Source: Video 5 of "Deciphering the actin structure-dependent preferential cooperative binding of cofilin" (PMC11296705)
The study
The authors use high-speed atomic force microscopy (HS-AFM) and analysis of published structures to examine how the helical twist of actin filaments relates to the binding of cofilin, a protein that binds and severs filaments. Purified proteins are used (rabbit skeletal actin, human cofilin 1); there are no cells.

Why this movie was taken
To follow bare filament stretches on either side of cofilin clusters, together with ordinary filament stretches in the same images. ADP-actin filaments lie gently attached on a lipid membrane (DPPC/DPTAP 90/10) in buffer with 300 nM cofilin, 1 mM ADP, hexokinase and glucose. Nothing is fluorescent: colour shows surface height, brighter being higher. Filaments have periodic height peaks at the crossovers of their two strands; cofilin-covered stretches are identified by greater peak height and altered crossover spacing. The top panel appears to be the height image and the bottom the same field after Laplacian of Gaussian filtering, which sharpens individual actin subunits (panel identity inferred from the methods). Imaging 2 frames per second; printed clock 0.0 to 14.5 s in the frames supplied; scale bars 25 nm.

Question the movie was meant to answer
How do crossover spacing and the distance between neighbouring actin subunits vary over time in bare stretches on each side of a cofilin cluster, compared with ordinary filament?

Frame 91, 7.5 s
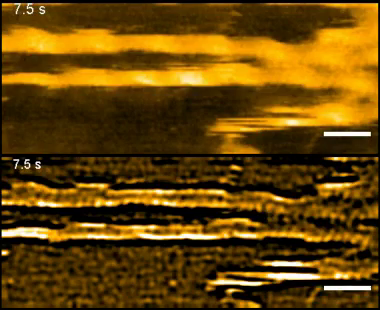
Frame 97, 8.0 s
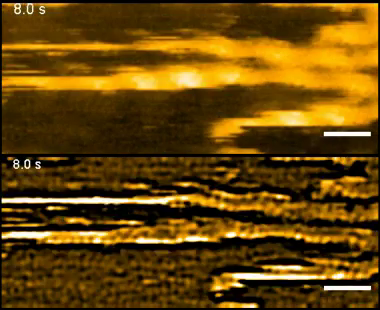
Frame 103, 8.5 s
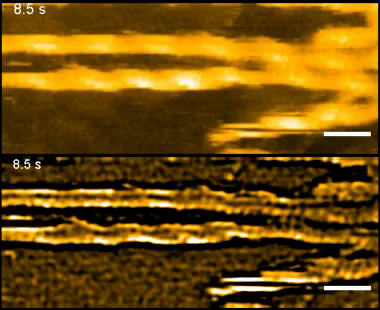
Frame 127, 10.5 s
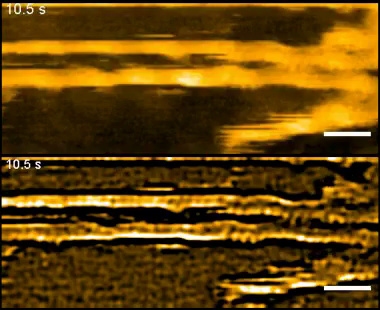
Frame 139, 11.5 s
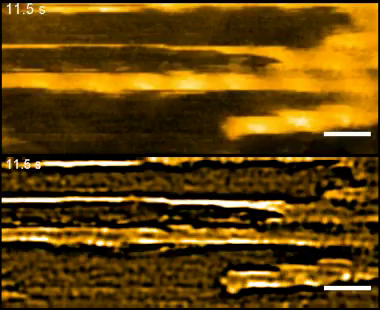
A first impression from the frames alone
Height falls at one cluster edge without unwinding of the helix. Seen: this crossover is tall in most frames to 8.5 s with dips at 4.0 and 7.5 s, is mostly low or split from 9.0 s, and partly recovers at 11.5 s. The other two stay tall, and the next bare crossover does not shift. Established: cofilin raises height and overtwists. Inference: if cofilin left, the actin kept its overtwist for seconds, a twist memory that could favour rebinding. Otherwise cofilin left from one strand only, or the filament rolled so that the crossover fell between subunits. Dips before lasting loss could be stepwise exchange.

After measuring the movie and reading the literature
Cofilin cluster edge loses height, helix stays overtwisted
In one filament, one edge of a cofilin patch looks about as low as bare filament in 8 of the last 12 scans, yet the shortened helix there does not relax, which the paper's own figure legend already states in words.

Cofilin thickens and overtwists actin, so a cofilin patch shows as tall, closely spaced crossovers. Here one patch covers three tall crossovers at 24 and 23 nm spacing, with a 37 nm half helix beyond on the crowded side. The first reader said the crowded-side crossover loses height without the helix unwinding. This is one event, and no test available here can show directly whether cofilin left.

The pixels support the observation. Among 30 real scans, the edge crossover is low, under 0.45 of the central one, in 2 of 18 scans to 8.5 s and 8 of 12 afterwards; the opposite edge is never low. Its height falls from 182 to 105 display units (p=0.001) while the other two do not change. Six measuring windows, four of which follow the filament edge, agree. Spacing to the central crossover goes from 23.2 to 22.4 nm (p=0.30), and 0 of 11 low scans exceed 29 nm. A relaxing half helix would add roughly 12 nm.

Several things limit this. The loss starts nearer 6.5 s and is intermittent, the 4.0 s dip is mild, a far bare peak on the crowded side also falls, and the central peak is near display saturation. The edge stays higher than the nearest crowded-side bare peak.

The cause is inferred. I favour partial or flickering loss of cofilin, with what remains holding the twist (about 45%); AFM sees only the upper surface. Rolling is a stronger rival than I first thought (about 25%): peaks are split in 7 of 11 low scans against 1 of 19 others, and the peak moves 1.7±0.7 nm inward when low, within the 2.5 nm that rolling allows. Yet the other cluster crossovers do not move with it (r=0.03), and small peaks split more easily. Complete loss with kept overtwist is about 20%, since bare barbed-end neighbours normally measure 37-38 nm. Artefact is about 10%.

The point is already in the source. The legend of Figure 6-figure supplement 1, citing this movie, says that the overtwisted P3-P4 half helix persists after cofilin is removed during imaging, and its 22 s still shows P4 low. The paper plots no height trace for it and tests neither partial loss nor rolling. Figure 7 and Figure 5-figure supplement 1 show no such loss. None of three other movies gave a second example. Only timing and flicker go beyond the paper.

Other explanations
1. Rolling or local phase change, so that the crossover falls between subunits. About 25%, raised after the splitting test. For: split peaks in 7 of 11 low scans against 1 of 19 others; inward shift 1.7±0.7 nm, within the 2.5 nm that the 2015 model allows, and that model lowers the peak; position of x235 follows its height (rho 0.45, p=0.014). Against: the common position of x145 and x190 does not follow the fall (r=0.03), and most late scans would have to hold one phase. The splitting test is not decisive, because small peaks split more easily and bare peaks also look split.
2. Complete loss at the edge with overtwist kept (the authors' stated reading). About 20%. For: near-bare height and 0 of 11 low scans relaxed. Against: still above x302, intermittent, and bare barbed-end neighbours normally measure 37-38 nm.
3. Scan, levelling or display artefact on the crowded side. About 10%. For: x358 also falls and the 6.5 s scan has faults. Against: same-scan ratio and six windows that follow the filament agree.

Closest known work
PMC11296705 (source, opened in passages) is nearest: it states the finding for this movie. Left as new: only the time course and flicker, and that partial loss and rolling are not excluded.
PMC4337605 (Ngo 2015, opened in passages): same method; cofilin raises height about 2 nm and shortens pitch 27%, overtwist spreads to the pointed-end side, barbed-end neighbours are normal, one cofilin-rod binds and leaves. No kept overtwist after edge loss in the passages read.
PMC4740740 (opened, keyword passages): cofilin-actin fusion changes neighbours toward the pointed end; no loss event in those passages.
PMC7246755 (keyword search only): nothing on persistence.
PMC7961102 (abstract opening only): boundary severing.

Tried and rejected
Repeated frames counted once. First baseline failed on one site and was replaced. Height windows in checks were misplaced and are withdrawn, including my earlier explanation that they caught the neighbouring filament; redone with edge following. Brightness drift as sole cause: same-scan ratio still falls. Shared phase shift of the cluster: not seen. Circular-shift test: the observed split is the largest of 30 shifts, a coarse test. Splitting test: went partly against the loss reading. Five literature searches gave no closer paper.

